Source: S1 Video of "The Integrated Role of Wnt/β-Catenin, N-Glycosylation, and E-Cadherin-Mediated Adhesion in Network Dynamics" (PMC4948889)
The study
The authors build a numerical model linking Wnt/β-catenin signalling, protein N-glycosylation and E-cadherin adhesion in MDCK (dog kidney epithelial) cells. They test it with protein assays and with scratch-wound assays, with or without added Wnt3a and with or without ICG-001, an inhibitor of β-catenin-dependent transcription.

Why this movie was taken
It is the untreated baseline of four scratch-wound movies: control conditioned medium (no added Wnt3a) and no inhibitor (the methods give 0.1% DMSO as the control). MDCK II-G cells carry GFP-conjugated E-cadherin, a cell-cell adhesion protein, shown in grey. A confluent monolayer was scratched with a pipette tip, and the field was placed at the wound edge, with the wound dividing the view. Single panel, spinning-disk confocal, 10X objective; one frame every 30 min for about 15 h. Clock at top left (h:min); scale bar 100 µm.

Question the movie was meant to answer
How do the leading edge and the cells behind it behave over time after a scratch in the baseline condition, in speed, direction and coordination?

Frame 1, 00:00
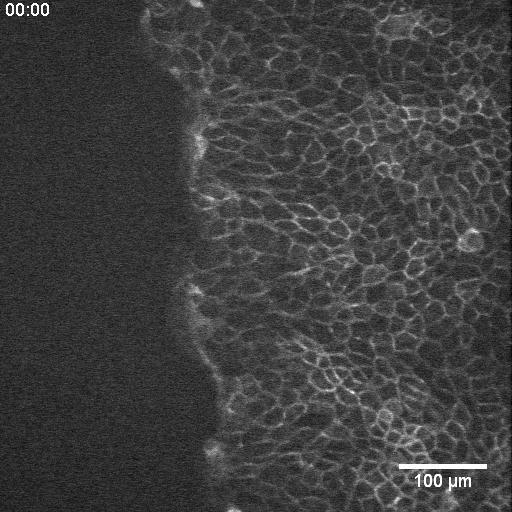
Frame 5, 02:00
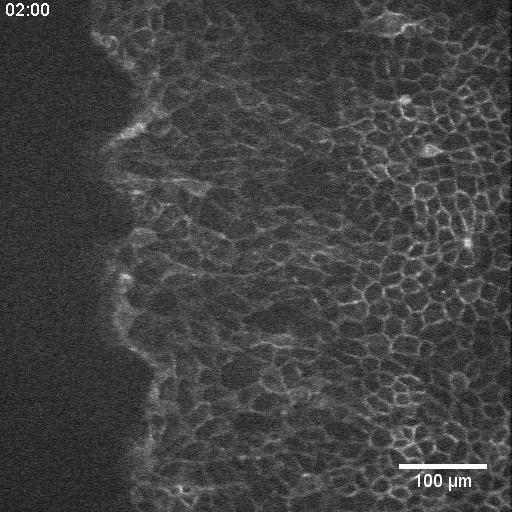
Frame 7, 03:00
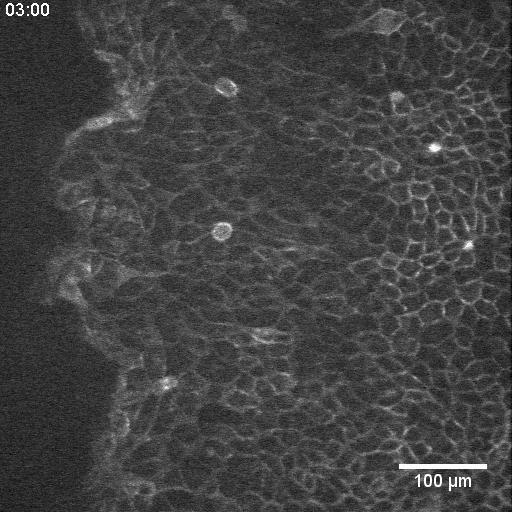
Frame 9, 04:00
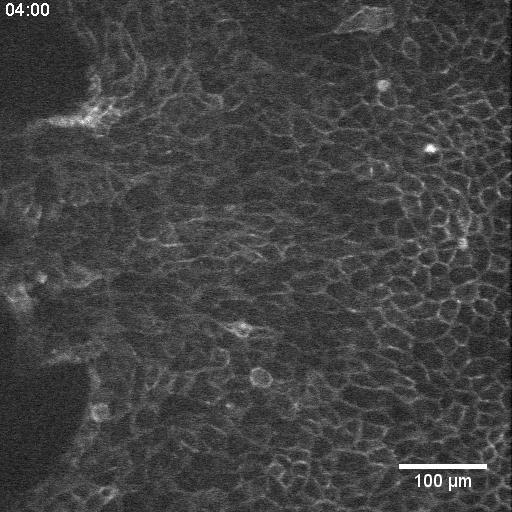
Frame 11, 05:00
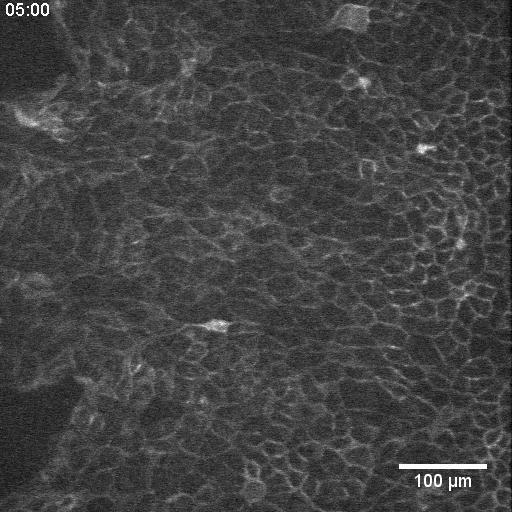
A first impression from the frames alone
A wave of E-cadherin outline fading moves backward through the followers, then reverses within the moving sheet. The frames show sharp junctions becoming faint as cells flatten and elongate, first near the margin (lowest about 02:30) and later deeper (about 06:30). Outlines recover in much of the middle sheet by 09:00-12:00 while migration continues. Sharp junctions still lie behind the fading zone, so whole-field defocus is a poor explanation. It is established that cell height and spreading change how much lateral membrane lies in one optical section. My inference is that junction area or E-cadherin allocation follows local stretch reversibly. In this study that matters because released or internalised E-cadherin could change the available beta-catenin pool. If so, the untreated wound itself might produce a travelling change in the adhesion/Wnt balance.

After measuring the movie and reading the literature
Cell outlines fade backward, then partly return
In one scratched kidney-cell sheet, the fluorescent outlines of follower cells faded from the wound inwards as the sheet was pulled out, and then largely came back although the sheet stayed stretched; why they came back was not tested.

What could not be tested comes first: there is no z-stack, second membrane marker, nuclear marker or beta-catenin reporter. Cell flattening, division and E-cadherin movement are therefore inferences, and everything below rests on one field per condition.

What is seen is solid for this movie. In the untreated sheet, 10 of 10 tissue patches followed as they moved lost outline contrast, and 9 of 10 regained at least half of the loss by 11-12 h. The fade runs backward: tissue near the margin dims by 1.5 h, tissue 80-140 px deeper by 4.5 h. The return is uneven, strongest in the upper band. Because moving tissue was followed, this is not deep cells sliding into view. Crisp rounded cells and steady debris inside the faded zone exclude gross defocus, not a subtle height effect.

The fade fits stretching. A zone of extension starts near the margin and moves deeper, and early contrast falls as area grows in 4 of 4 movies. Backward waves of stretching and cell enlargement are already known.

The return does not fit the first reader's idea that outlines follow stretch reversibly. In the 9 recovering patches, area stayed within about 10% of its value when outlines were faintest. A cell-spacing index rose and came back in 3 of 3 lines, suggesting that cells became small again, perhaps by division, as growing MDCK tissues do. This part is only a moderate bet. The index is insensitive: doubling the length of real tissue in a test moved it only to 1.14.

Several results go against a simple story. Fewer patches faded in the other movies (20 of 36). In Wnt3a-treated S2, only 2 of 8 faded patches recovered, although cell spacing returned in 2 of 3 lines. In inhibitor-treated S3, 6 of 6 recovered, but 3 of those did so while area shrank. In S3 and S4 spacing hardly changed although some patches faded. In S1, fluorescence per original patch had already risen 1.3-1.8 times at 5 h in the front half of the sheet, too fast for growth, so optical or area errors contribute.

Nothing shows E-cadherin leaving junctions: interior signal is flat while outlines dim. The Wnt link remains speculation.

The source paper plots speed, correlation length and direction, and its blots are bulk. The fade is unreported there, but it is mainly a new readout of a known wave. The useful correction is limited to S1: outlines returned without the sheet giving back its stretch.

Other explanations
1. E-cadherin leaving junctions reversibly (endocytosis or release), the first reader's idea: about 12%, untested. For: contrast falls somewhat more than net mean; boundary signal drops (88 to 74 at 320-384 px, 0 to 4 h). Against: interior signal does not rise (59 to 58; watershed boundaries are imperfect in faint areas), and fluorescence per original patch does not fall in 9 of 10 lines at 5 h (0.94 in one).
2. Local focus or cell height relative to the section: about 15%. For: no z-stack, outlines look broadened, field-wide dips, and the too-fast early rise in signal per patch. Against: crisp rims and steady debris widths; the 10X 0.3 NA lens should collect most of the cell height (inference from optics).
3. Return by sheet relaxation: about 10% in S1. Against: 9 of 9 recovering patches within 10% of the area at minimum. For: 3 of 6 in S3.
4. Sharp deep cells moving into view: about 3% as the whole cause. Against: seen on moving tissue.
5. Bleaching or fixed illumination: about 3%. Against: median rises, local effect, different profile in S2.

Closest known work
Nearest opened: PMC4109844: backward waves of acceleration and stretching in wound assays, including MDCK, and backward change to larger, elongated cells. Same: the mechanical pattern. Differs: HGF/SF-amplified; passages read give no E-cadherin intensity. What is left as new: the E-cadherin outline readout of that wave and its partial return in S1 without loss of stretched area.
PMC7591531 (opened): MDCKII; cell area and elongation rise at the edge and spread retrograde by 24 h. Differs: redox readout.
PMC7498264 (opened): expanding MDCK tissues; density falls from 4 to 12 h in small tissues, and growth later outpaces area. Same: spreading then crowding. Differs: circular tissues, no E-cadherin readout in passages read.
PMC8492311 (opened): lower E-cadherin in mouse epidermal wound fronts via GRHL3/FSCN1. Differs: keratinocytes, days, expression-driven.
PMC5990758 (abstract only): backward velocity waves without proliferation.
PMC6053302 and PMC5356630 (abstracts only): strain or stretch releases beta-catenin; plausibility only.

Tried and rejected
Watershed cell areas as density: over-segments faint areas, used only for boundary and interior levels. Contrast against instantaneous strain rate: weak and inconsistent, which counts against a rate-driven reading. Contrast against area late in S1: only -0.25, against reversible coupling to stretch. Debris as a fine focus ruler: too few and large; excludes only gross defocus. Spacing index as a calibrated cell area: rejected, too insensitive. Treatment comparison: one field each. Searches for closer E-cadherin work found none; titles and abstracts of open papers only.

